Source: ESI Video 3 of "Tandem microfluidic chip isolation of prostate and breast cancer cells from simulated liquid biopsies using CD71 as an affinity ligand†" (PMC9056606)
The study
The authors spike cultured human cancer cells (PC-3 prostate or MDA-MB-231 breast) into blood and pump it through PDMS-on-glass microfluidic chips coated with anti-CD71 antibody, which is meant to hold the cancer cells. One chip has five parallel 1 cm capture channels with herringbone structures.

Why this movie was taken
It is part of the description of how cells travel in the 5-channel chip, here probably with flow from inlet to outlet; a companion movie has the flow reversed. Single greyscale view; the first and last frames show different parts of the chip. Bright objects are probably cancer cells stained with MitoTracker Green (blood cells were stained with propidium iodide); the cell line, spike level and filter are not stated for this movie. Capture channels are 1000 µm wide and the narrow channel leading to them from the inlet is 100 µm. Frame interval not given; no scale bar.

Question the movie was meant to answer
How are moving cells distributed across the width of the capture channel for this flow direction?

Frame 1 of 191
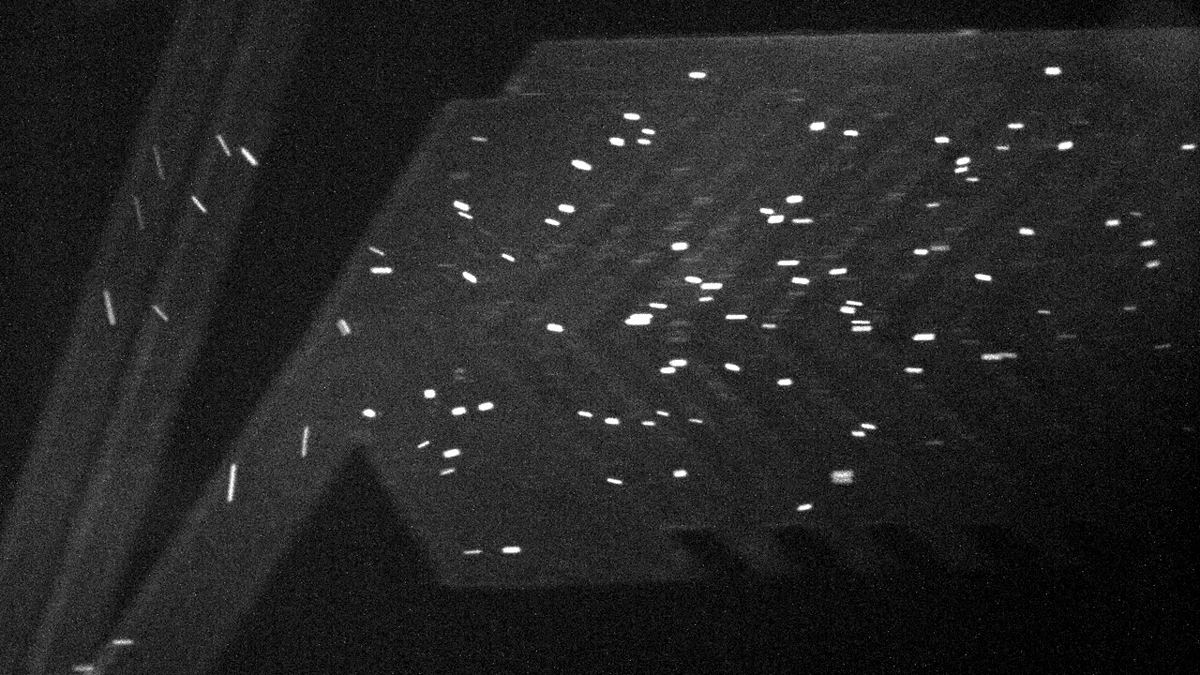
Cultured cancer cells, probably carrying MitoTracker Green in their mitochondria, are spread through the entrance of an anti-CD71 capture channel. CD71 is the transferrin receptor, which proliferating cells use to take in iron; tumour cells often display it abundantly, so wall-bound antibody can hold a cell that touches it long enough for bonds to resist shear. A narrow, slanting feed opens into the wide chamber, whose chevron grooves are faintly visible. In other herringbone devices, such grooves stir the stream sideways and bring cells to the surface; in smooth laminar flow, cells largely keep to their streamlines. The movie asks where across the width cells travel.

Now cells occupy much of the chamber's width, densest from the middle toward one side and sparse along the side nearest the feed's junction, although dimmer illumination there downstream may hide some. In the narrow feeds many cells blur into longer streaks, as expected for faster flow, but these streaks cut across the channel axis. The view was therefore probably panning during exposure, so the chamber's short, mostly lengthwise streaks could come from drifting or attached cells. One frame establishes neither flow direction nor capture, and cannot show whether grooves, inlet geometry or loading caused the uneven distribution.

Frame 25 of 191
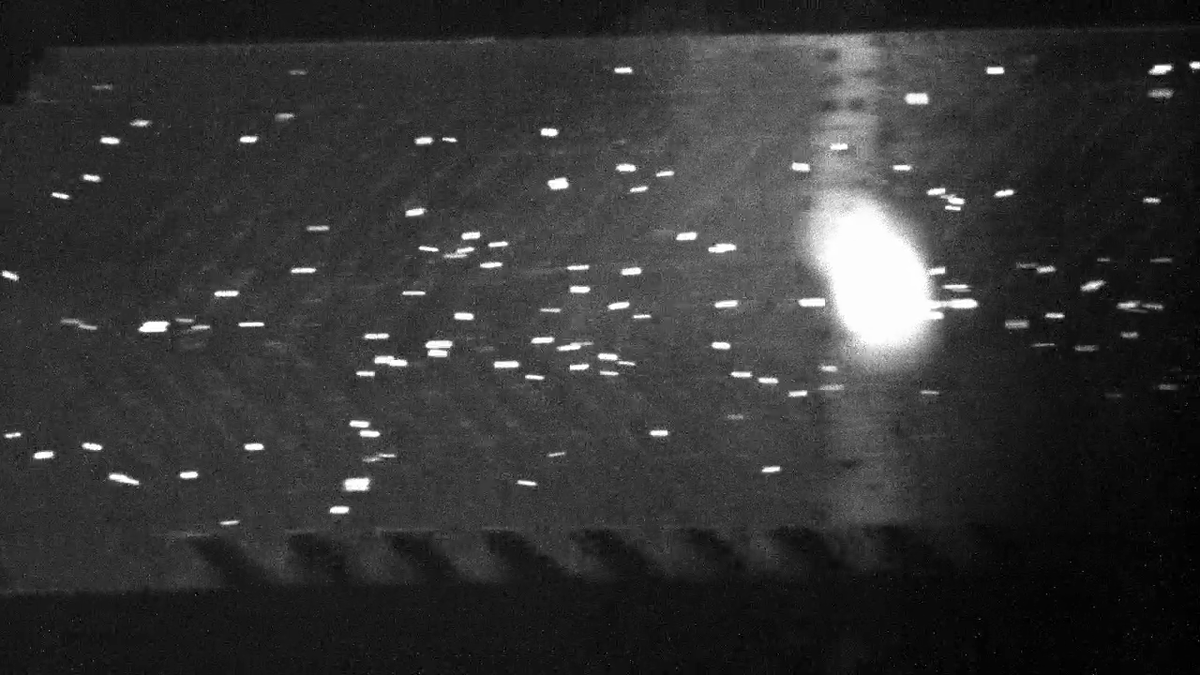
Flow is now carrying cells from the feed junction deeper into the chamber, along its length, mostly at about 25–35 µm per frame if the channel is 1000 µm wide. While the view paused, cells fanned out over the widening entrance: one small group slid outward along the junction-side wall, and others spread toward the opposite side. This is expected of cells riding streamlines that part as the feed opens. Once over the grooves, several flank cells instead began to edge back toward mid-width, which widening alone would not produce.

Other cells, including one beside that group's path, stayed fixed to the chip. They may be held by CD71–antibody bonds, but settling or nonspecific sticking would look the same. Streaks shrank to dots during the pause and returned with panning, so streak length does not measure cell speed here.

Cells remain spread over most of the width, and a few run straight beside the plain-edged wall opposite the junction. The large chip-fixed glow, far bigger than a cell, is probably a fluorescent deposit or mark and hides cells crossing it.

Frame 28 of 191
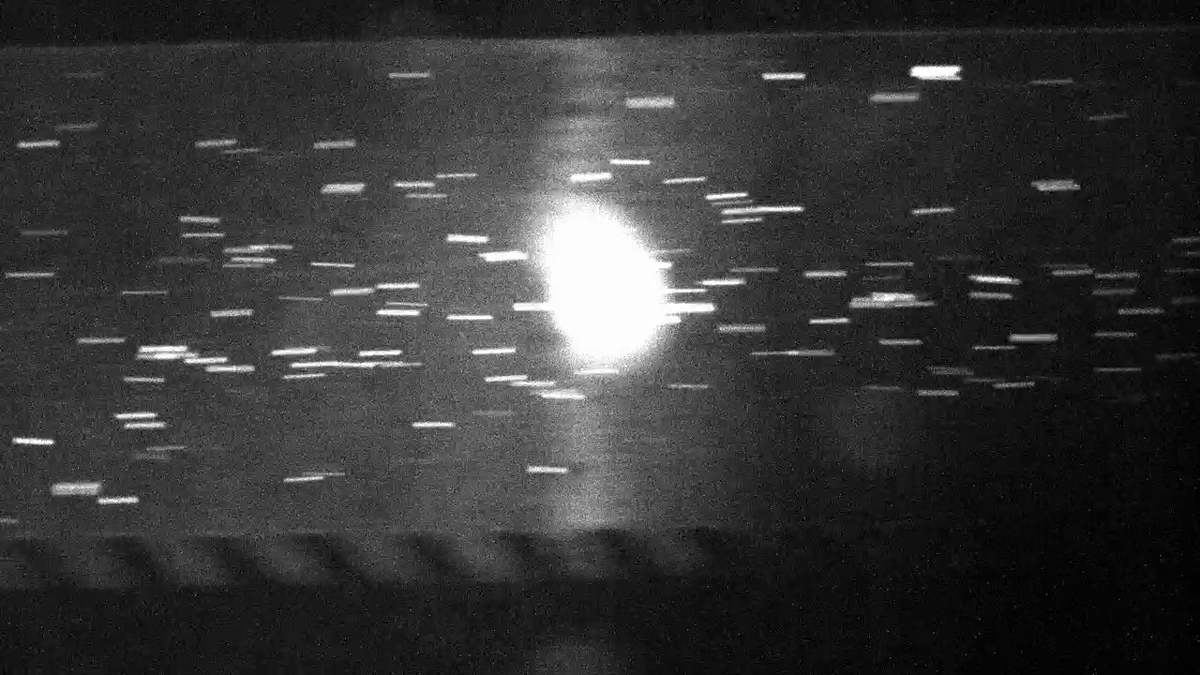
Flow keeps carrying most cells deeper into the chamber, while a minority stay fixed to the chip. Measured against the groove edges, one cell near the groove-edged wall moves past a stationary pair beside it. Wall-held CD71 could explain why that pair stays, but so could settling or nonspecific sticking. Mobile cells do not all travel at one rate, and some at mid-width lag. They are probably nearer the floor or ceiling, where laminar flow is slower.

Several cells on both flanks also shift slightly toward mid-width as they advance. The entrance's outward spread is now behind them, so gentle circulation driven by the chevron grooves is a likely, though unproven, explanation. The sideways motion is small compared with the forward travel, and other cells hold their lanes. Cells therefore remain concentrated around the middle, with a thinner population on each flank. Attached cells streak too, because the view is panning again.

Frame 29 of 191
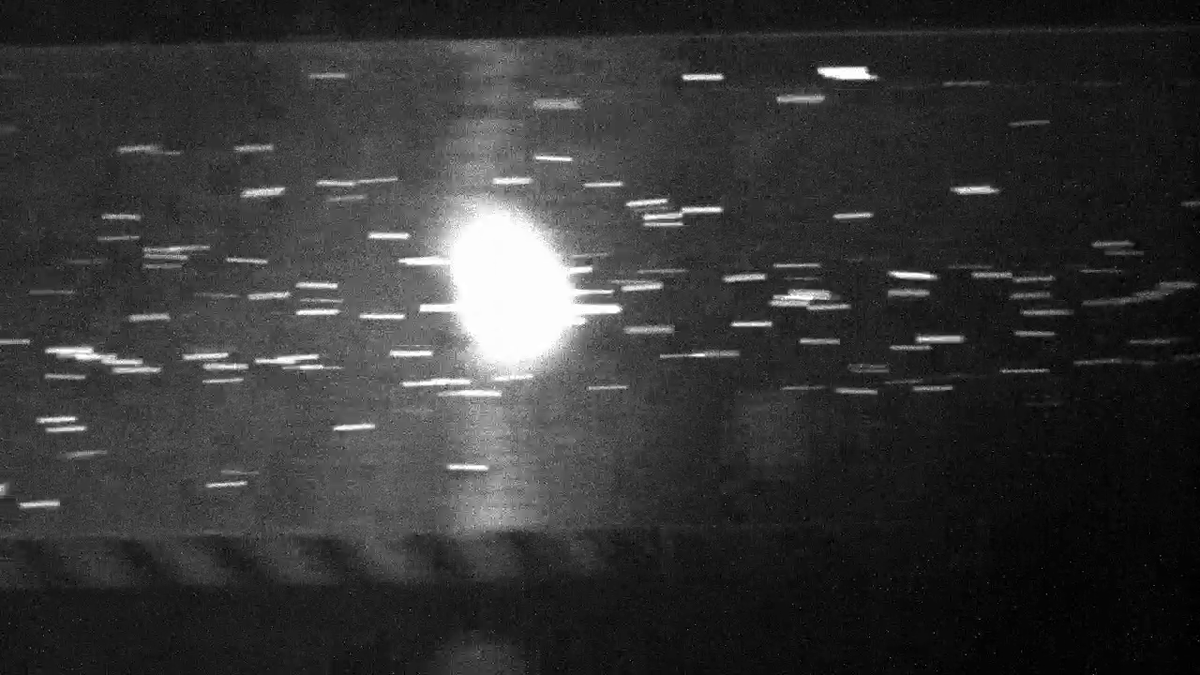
Flow carries most of the cells a short way deeper into the chamber, while a few stay fixed to the chip, including some beside the plain-edged wall and at least one near mid-width. Measured against the large fixed glow, the moving cells gain roughly one to two cell diameters at broadly similar rates. The fixed cells keep their place under that passing stream, which shows resistance to shear but not whether CD71 is what holds them. They also leave slightly longer streaks than mobile cells, because the view is panning and downstream travel partly cancels the blur.

Sideways shifts over this one frame are small and mixed: cells near the plain wall mostly edge inward, but several near the groove-edged wall edge outward, and a few neighbours shift the opposite way. A shift this brief cannot separate lasting drift from a local swerve as a cell crosses one groove, so it neither supports nor undoes the inward drift seen earlier. The mid-width concentration is unchanged.

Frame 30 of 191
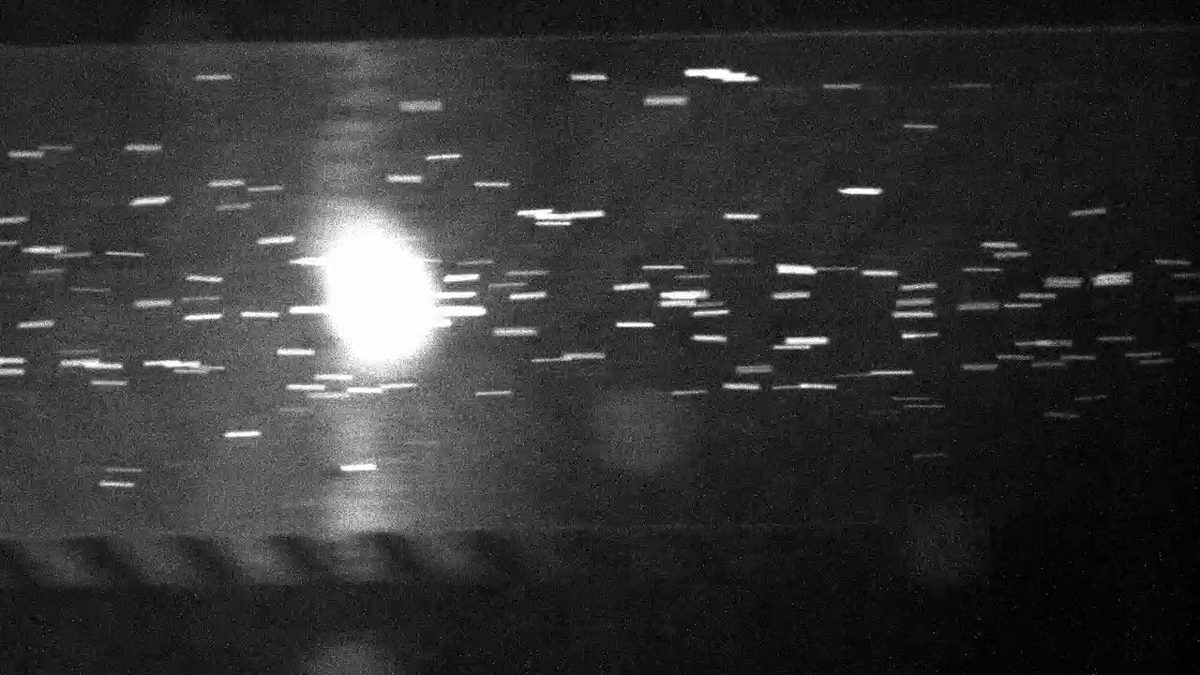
Flow carries most cells another roughly two cell diameters deeper into the chamber, about 30–40 µm if the channel is 1000 µm wide, while a few stay fixed to the chip. Beside the plain-edged wall, a mobile cell pulls ahead of the stationary cell it overlapped. Mobile cells on that flank advance at least as far as those at mid-width, so drag from the side wall is not what mainly separates fast cells from slow ones. Height between floor and ceiling, the shorter dimension in chips of this kind, probably matters more.

Two stationary cells near that wall and one at mid-width look softer than their passing neighbours, so they probably sit out of focus on the floor or ceiling. Surface contact is needed for CD71–antibody capture, but does not exclude settling or nonspecific sticking.

Sideways motion remains small and mixed: several cells on the plain-wall side drift toward mid-width, while just past mid-width close neighbours shift in opposite directions. Neighbours at different points of a groove could do this. The mid-width concentration persists.

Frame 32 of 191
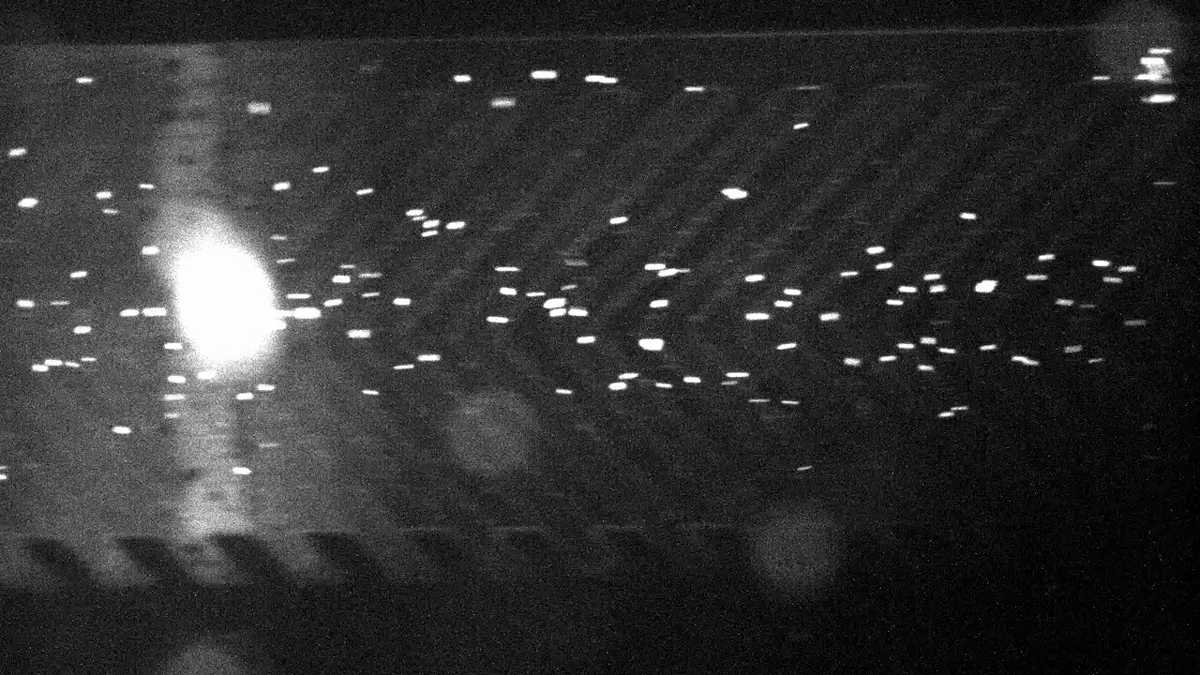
Flow carries most cells about 55–65 µm deeper into the chamber over two frame intervals, with the fastest near 70 µm, so delivery looks steady. The two soft cells near the plain-edged wall and one at mid-width still hold their places on the chip. The mobile cell that overlapped a stationary one is now clearly separated from it, so brief contact there did not become capture. A bright clump near the plain wall has only just entered view, so whether it is attached is unknown.

The chevron grooves now show across the chamber, their arms opening downstream from an apex slightly toward the groove-edged side. Cells on the plain-wall side again drift toward the apex, while those on the other side shift both ways. In similar devices, fluid beside the grooves is steered outward along the arms and returns inward at other depths. That may explain the inward drift, and it may help keep cells dense near the apex, although the inlet's own distribution could also do so.

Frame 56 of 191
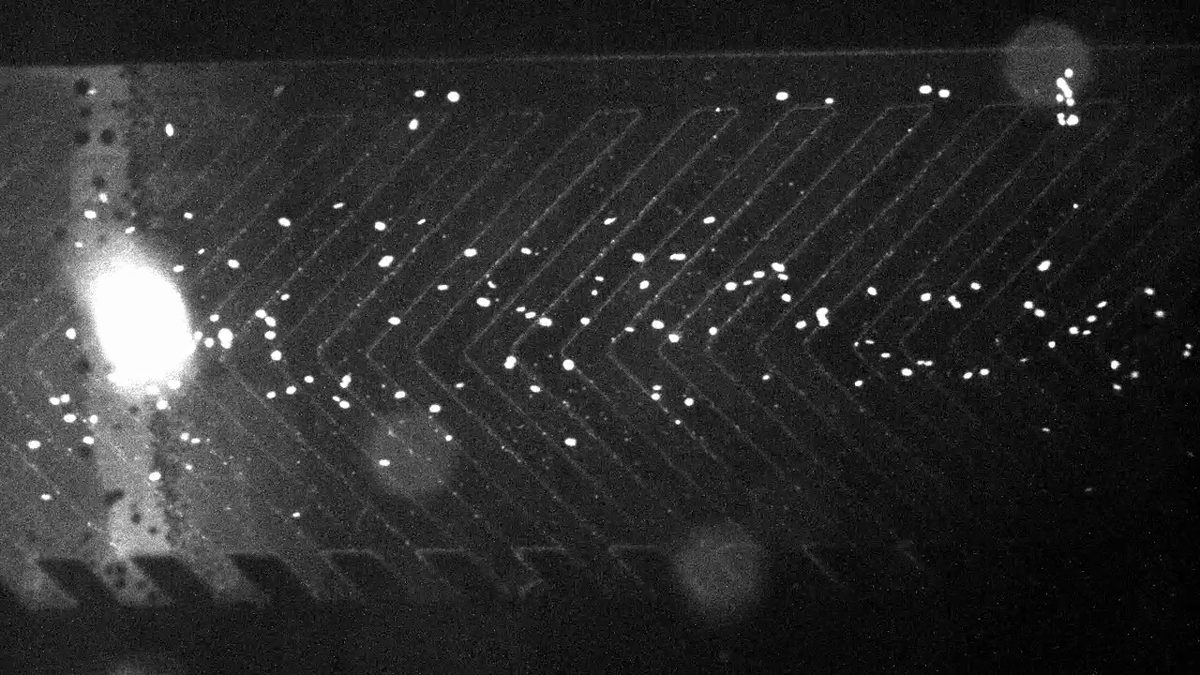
Flow keeps delivering cells at a nearly steady pace, and one of them is caught. At the clump near the plain-edged wall, whose status was unknown, a cell arrived, crept about 25 µm along the attached cells over roughly ten frames and came to rest among them. It has held there since, so the clump is attached and gathering members. Creeping before stopping suggests weak, repeated adhesion, perhaps cell to cell, but does not identify CD71. Other cells skirt the clump and leave.

A close pair beside the same wall travels well over half a channel width in its own straight lane, past a cell that never moves. The grooves stop short of this wall, and the lane in the groove-free strip is faster (about 35 µm per frame) than typical mid-width travel (about 25). Two cells near the apex, just downstream of the glow, also hold.

Over the grooves, many paths weave by about 10 µm, about once per groove, while flank cells edge inward by tens of micrometres. Groove-driven flow would explain both. Mobile cells are gathering beside the apex line, beginning to form two bands.

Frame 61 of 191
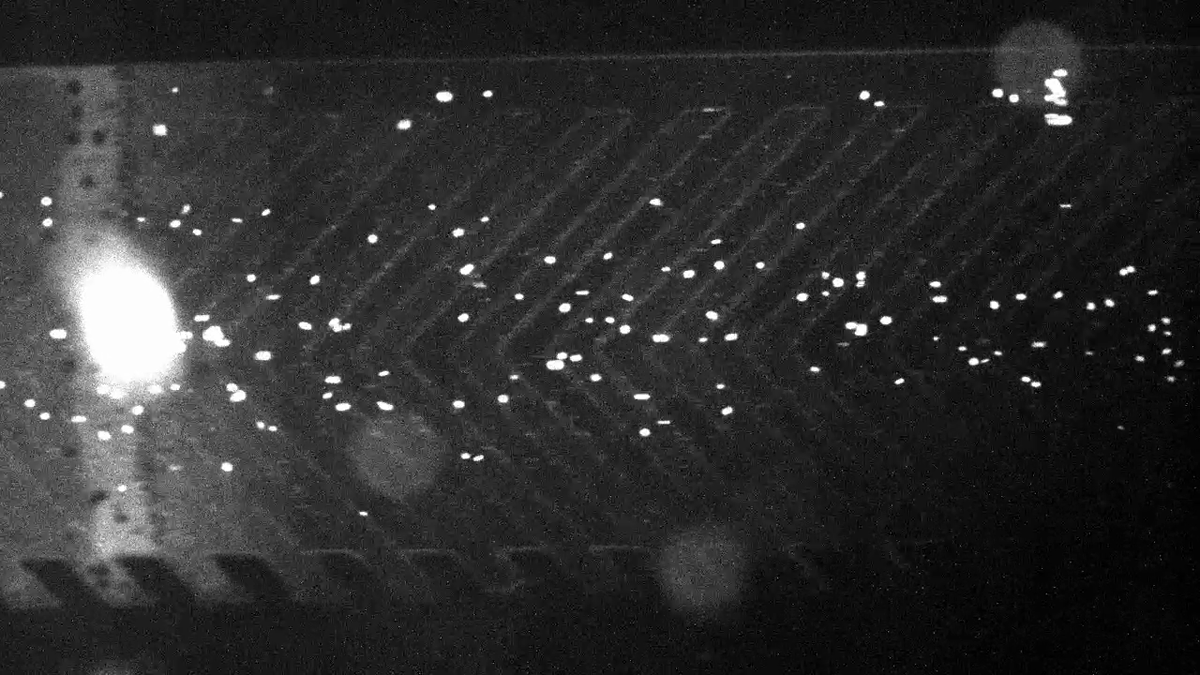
Flow carries most cells roughly 110–180 µm deeper into the chamber at a nearly steady pace, while the scattered attached cells hold. Near the plain-edged wall, a passing cell draws level with an anchored one, overlaps it and moves on, so a cell can pass over this spot without being caught. Several single cells near the chevron apex also stay put, and the plain-wall clump gains no obvious members; no new arrest is seen. One mobile cell now overlaps an attached cell at the apex line, outcome unknown.

In the same near-wall lane, a trailing cell almost catches its leader, closing most of a gap of about 90 µm. As they share nearly the same distance from the wall, they probably ride at different depths, the slower one closer to the floor or ceiling, where antibody contact is likelier.

Cells on both flanks again edge inward, by about 10–30 µm, supporting groove-driven circulation. The apex-line concentration persists.

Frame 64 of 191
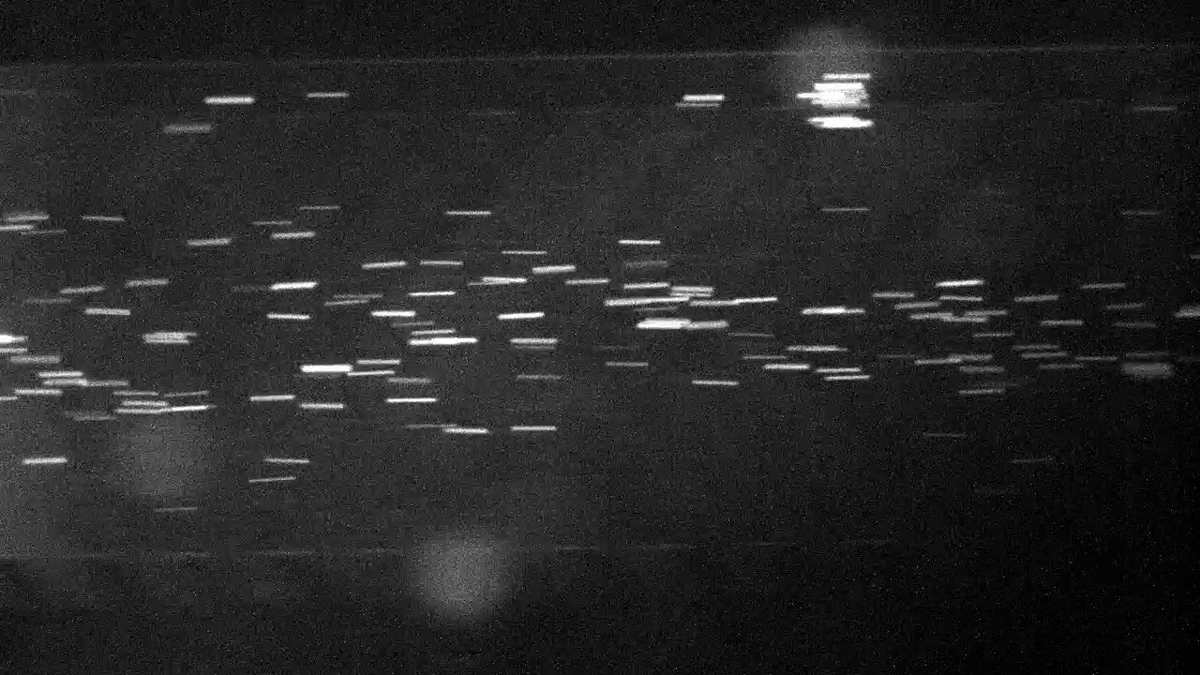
Flow carries most cells roughly another 100–120 µm deeper into the chamber, keeping its earlier pace, while the attached cells hold. Two stationary cells near the plain-edged wall move exactly with the clump as the view pans downstream, so their lengthening streaks are camera motion. In that same lane, a trailing cell now draws level with and slightly passes its leader. This strengthens the idea that cells equally far from the wall travel at different depths, with the slower one probably nearer the floor or ceiling.

Two other mobile cells close in on the clump and begin to overlap it; whether they stick is not yet known. Near the apex line, cells that lay against a stationary bright cell move clear, so closeness in this view again did not become capture, and no new arrest is visible.

Cells remain concentrated at mid-width, with only a few on the flanks. The band still looks narrow in stretches that were dimmer before, so dim light is less likely to explain all of the narrowing.

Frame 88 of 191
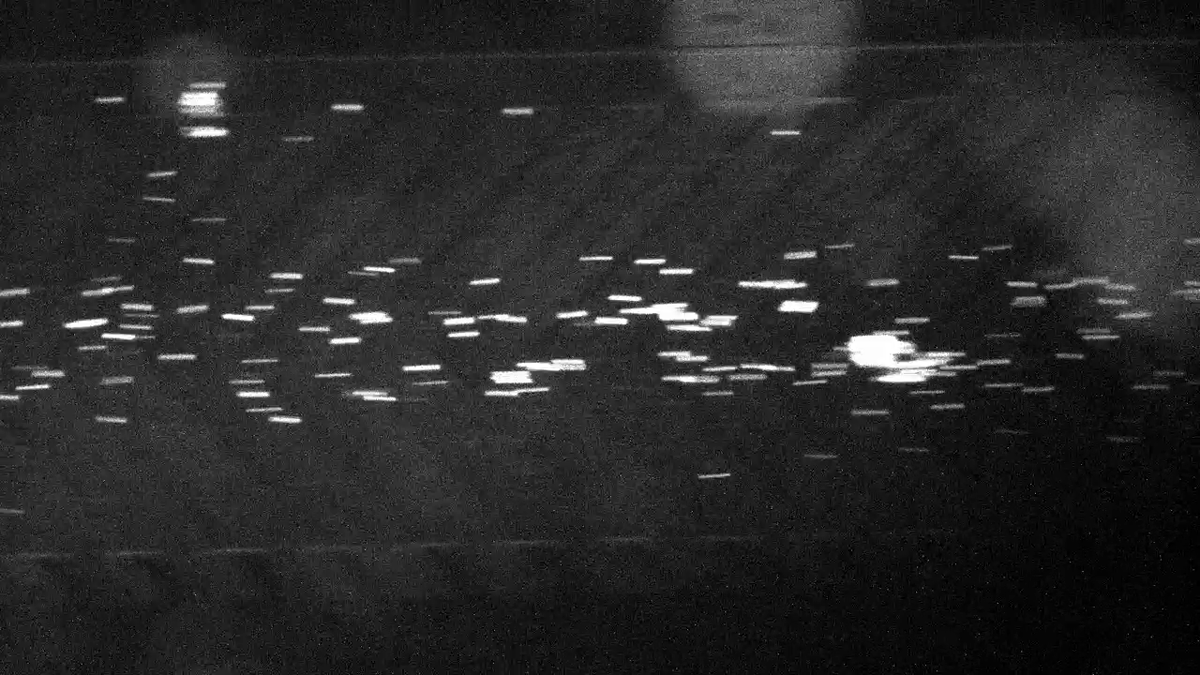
Flow keeps carrying cells downstream, and the plain-wall clump has caught another: by the time the view paused, a cell sat on its upstream edge. It then crept about 10 µm into the group and stayed. It is probably one of the two that had closed in, and the other is no longer there. Later arrivals swung around the clump and moved on, so capture there is occasional. Cell-to-cell adhesion and wall-held CD71 could both cause it.

A large attached cluster of tightly packed cells, with trailing singles, has come into view on the chevron apex line. It may have grown by accretion or lodged as a ready-made aggregate; no clear gain is visible here. Passing cells part around it, so its body deflects the stream.

Free-running cells beside the plain-edged wall make about 35 µm per frame and typical mid-width cells about 20–30, so side-wall drag does not set the speed. With attached cells left out, nearly 80% of the moving signal lies within about 300 µm of width, in two bands beside the apex line with a thinner strip between them.

